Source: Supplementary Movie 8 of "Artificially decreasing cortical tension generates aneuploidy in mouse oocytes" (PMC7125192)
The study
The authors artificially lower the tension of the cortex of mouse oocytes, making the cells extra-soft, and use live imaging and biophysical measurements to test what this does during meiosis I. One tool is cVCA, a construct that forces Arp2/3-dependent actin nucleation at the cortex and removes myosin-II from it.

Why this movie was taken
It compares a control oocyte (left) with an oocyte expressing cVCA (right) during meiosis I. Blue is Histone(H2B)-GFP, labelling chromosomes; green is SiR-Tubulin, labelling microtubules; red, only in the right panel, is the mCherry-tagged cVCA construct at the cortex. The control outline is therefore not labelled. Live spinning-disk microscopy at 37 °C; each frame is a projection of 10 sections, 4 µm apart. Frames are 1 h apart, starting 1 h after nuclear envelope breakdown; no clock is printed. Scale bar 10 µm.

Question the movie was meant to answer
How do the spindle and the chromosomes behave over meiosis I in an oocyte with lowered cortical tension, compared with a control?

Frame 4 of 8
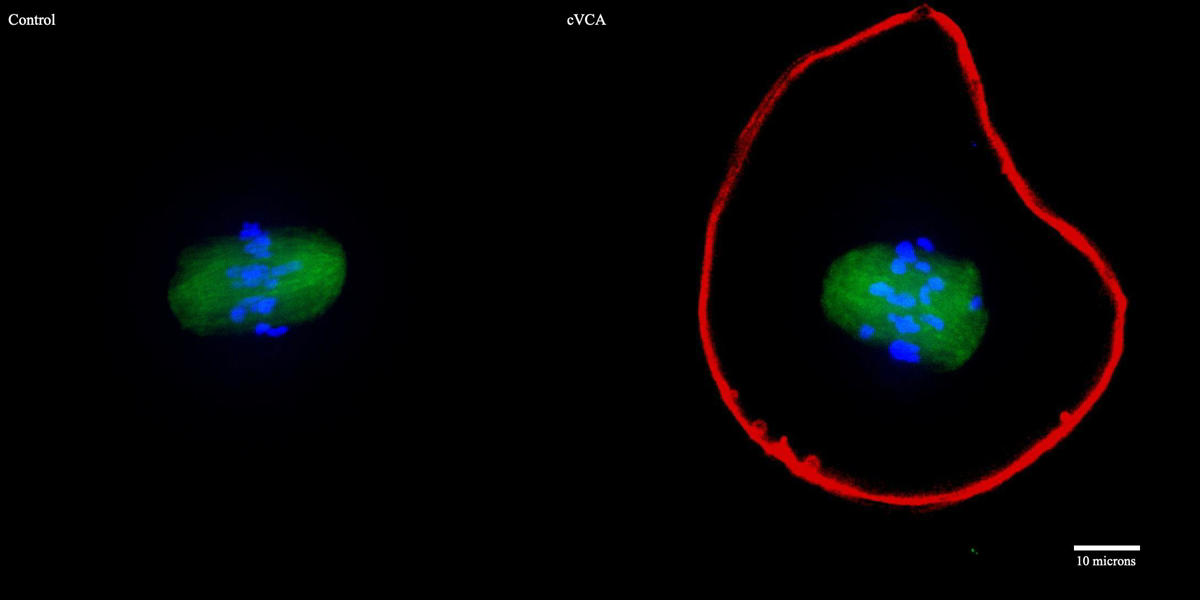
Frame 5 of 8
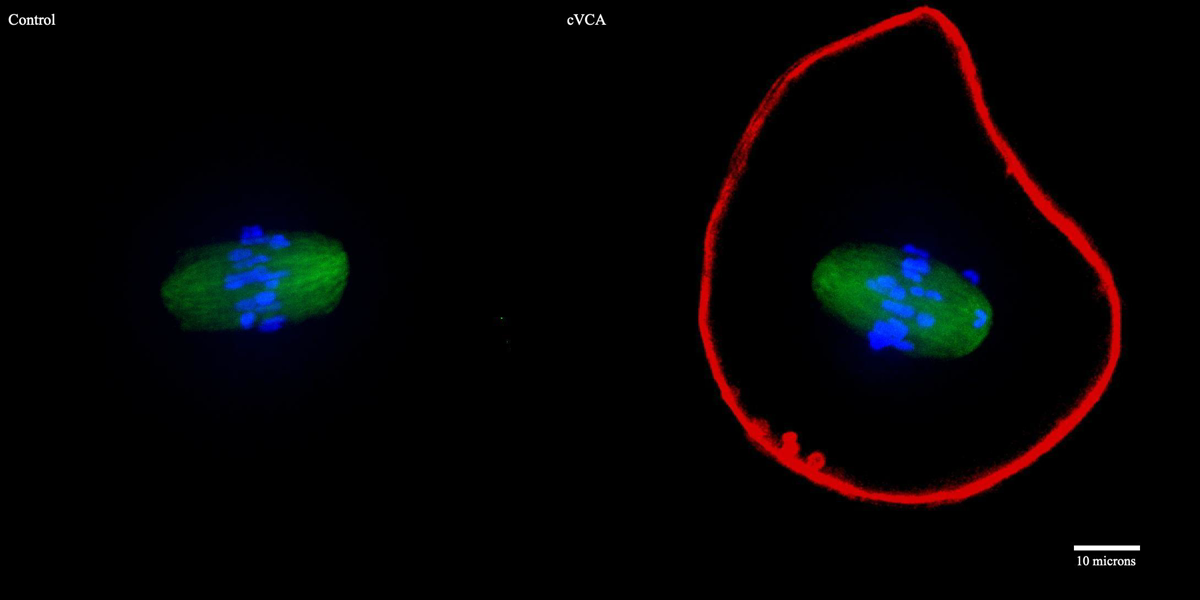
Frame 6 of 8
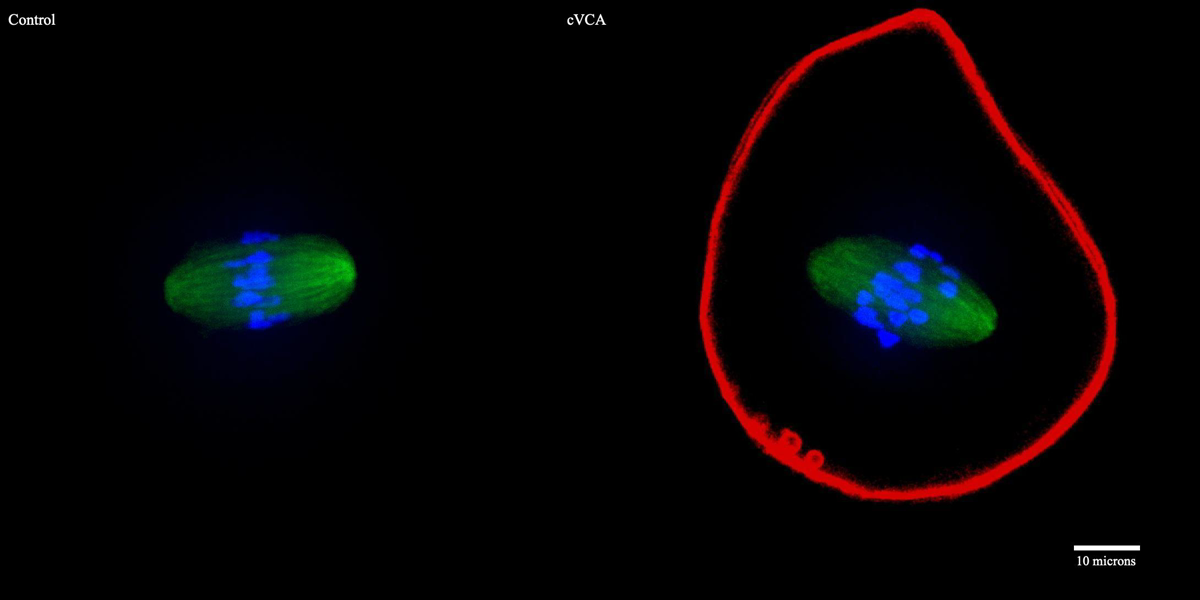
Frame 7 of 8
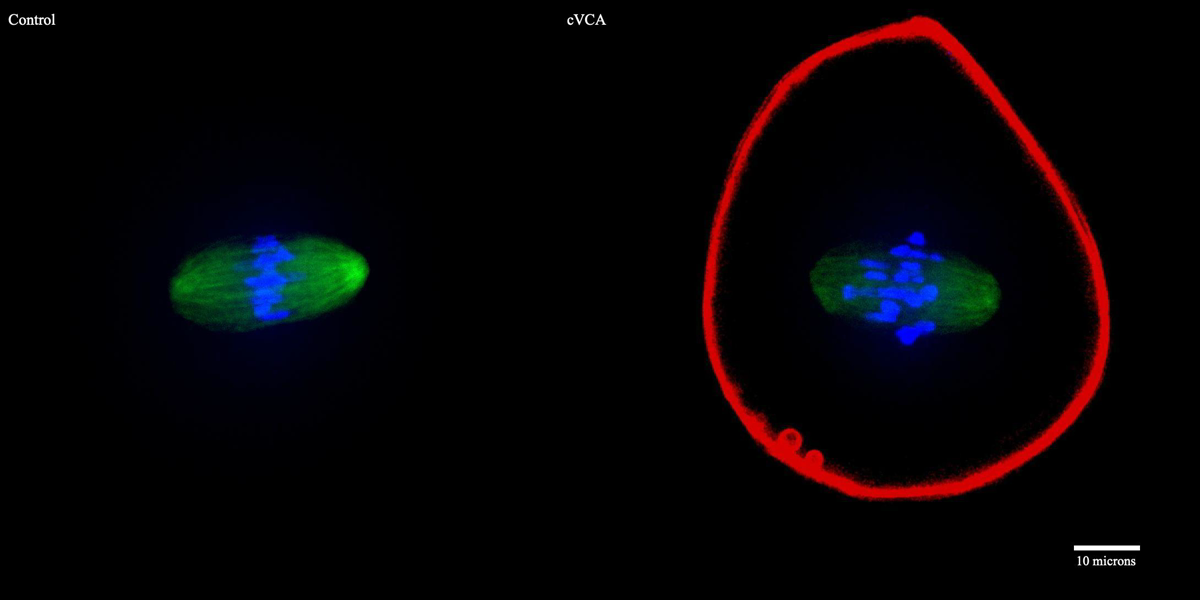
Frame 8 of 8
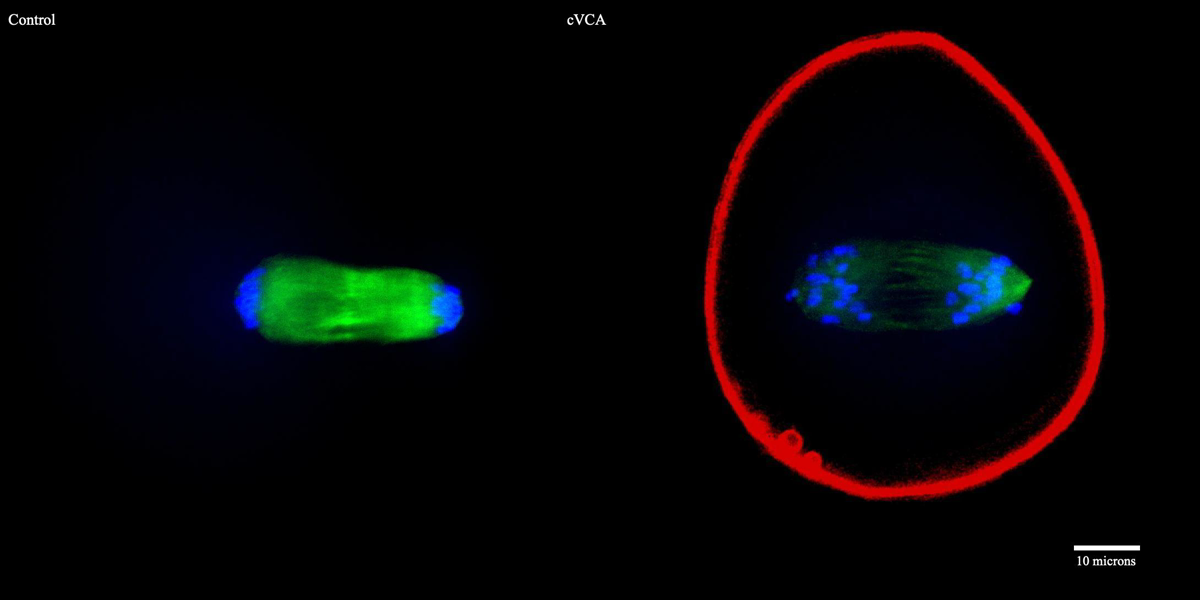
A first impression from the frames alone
Chromosomes stay poorly aligned on a well-formed spindle far from the softened cortex, and anaphase proceeds anyway. Frames: from frame 5 the two spindles have nearly the same length and width. The control's bivalents tighten into a plate about 8 µm deep, while the cVCA bivalents stay spread over about 14–15 µm of the axis in frames 6–7. Both cells are in anaphase by frame 8, so the spread was not followed by an obvious arrest. Knowledge: the oocyte checkpoint tolerates a few misaligned bivalents. Inference: a change at the cortex reaches chromosomes many µm away without an obvious effect on spindle size. Possible routes are myosin-II released into the cytoplasm, altered spindle or cytoplasmic actin, or altered cytoplasmic mechanics. This is one cell per condition, and spindle tilt in depth could inflate the spread.

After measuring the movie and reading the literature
Soft egg cells misalign chromosomes, yet still divide
In one mouse egg cell with an artificially softened surface, the chromosomes stay scattered along a spindle of normal size and then separate anyway; this is real, and it is the main result the source paper already reports.

What this movie cannot test comes first: it shows one control and one cVCA oocyte, in projection, with no myosin or actin label. Neither spindle tilt in depth nor cause can be settled from it.

What is seen: a mouse oocyte in meiosis I normally gathers its paired chromosomes (bivalents) into a plate before separating them. In 3 of 3 pre-anaphase frames (5-7) the cVCA chromosomes are more spread along the spindle: 19.1, 14.1 and 14.6 µm against 10.8, 8.7 and 8.7 µm, while spindle length and width differ by less than 1 µm. They lie at least 13.7 µm from the in-plane cortex. In frame 8 both cells are in anaphase, with looser chromosome masses in cVCA. Against this, the frame 6 difference shrinks to 8.6 against 10.9 µm if the axis may swing by 25°, and a plate tilted 20-25° in depth could match the spread. Separate off-plate bivalents argue that tilt is not the whole story.

The same direction appears in 3 of 3 testable movies: strongly in Movies 10 and 4, weakly in Movie 11, where frame 14 is nearly equal. The paper counts misalignment in 48% of 61 cVCA oocytes and 15% of 52 controls, so about half of softened oocytes look normal.

The source paper reports this as its central result. Figure 2a appears to show these same two cells with the scattered chromosomes enlarged, and Figure 2d equal spindle length. Anaphase is described as on time, and euploidy falls from 80% of 35 to 37.5% of 16. A second construct gives the same defect.

The first reader listed three routes from cortex to chromosomes. The paper argues against actin, force on the spindle and cytoplasmic motion, and favours released myosin-II: cytoplasmic myosin-II rises and ML-7 narrows the plate from 14.61 to 11.81 µm. This is weaker than it looks. A referee called the antibody and ML-7 non-specific, other manipulations failed, and ML-7 slightly narrows control plates too. Steric blocking remains the authors' suggestion. So the interpretation is supported in that a cortical change reaches the chromosomes, but its route is only partly tested.

Weak checkpoint response to misaligned chromosomes is prior knowledge; later work links softened, vitrified oocytes to misalignment. The finding is correct and already published; nothing in the observation is new.

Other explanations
Projection tilt: a flat plate 17 µm across and 8.3 µm deep tilted 20-25° would project to about 14-15 µm with little change in spindle length (geometric estimate), so for this one cell extent alone does not exclude it. Against: separate off-plate bivalents in frame 5 and loose anaphase masses; Movie 10, whose protocol placed spindles parallel to the imaging plane. Sole cause 0.07. 
Altered cytoplasmic or spindle F-actin: levels unchanged, cytochalasin D does not rescue (17 vs 16 oocytes); 0.07. 
Weaker mechanical force on the spindle: cutting shows reduced force in cVCA (11 control, 10 cVCA), but Fmn2-/- oocytes are reported to align normally; 0.08. 
Changed cytoplasmic mechanics: volume down 9.45% (10 vs 10), vesicle motion similar; 0.05. 
Ordinary variation: 15% of 52 controls vs 48% of 61 cVCA oocytes are misaligned, so one cell could be chance although the population effect is not; 0.15 for this cell. 
Slow alignment rather than failure: efficiency is lower at 3-3.5 h, then catches up, but misalignment persists 30 min before anaphase in the paper; contributor 0.2.

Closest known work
Nearest: PMC7125192 (source paper, opened): same finding, apparently the same cells in Fig 2a, plus population counts and mechanism tests. Nothing in the observation is left as new. 
PMC8987233 (opened by passages): vitrified mouse oocytes have lower cortical tension and more misalignment (45.35% of 44 vs 18.37% of 64), reduced by concanavalin A; differs in that spindles are also abnormal and softening is by freezing. 
PMC3898714 (opened by passages): states that the meiosis I checkpoint responds weakly to a few misaligned chromosomes; no cortical manipulation. 
Chaigne et al. 2015, cited in the source as the origin of cVCA, did not come up in the search and was not opened.

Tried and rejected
Changed threshold (80-220) and swung the axis by 25°: frames 5 and 7 hold, frame 6 shrinks to 8.6 vs 10.9 µm. Modelled out-of-plane tilt: could match the extent of one cell. First Movie 4 measurement was wrong (wrong scale, scale bar included); redone in a check, where the lowest threshold still picks up cVCA spindle background. Movie 11 looked equal by eye in its last frame; measuring it gave a small difference in the same direction, nearly absent in frame 14. A first peer-review search returned no match; a second one worked.

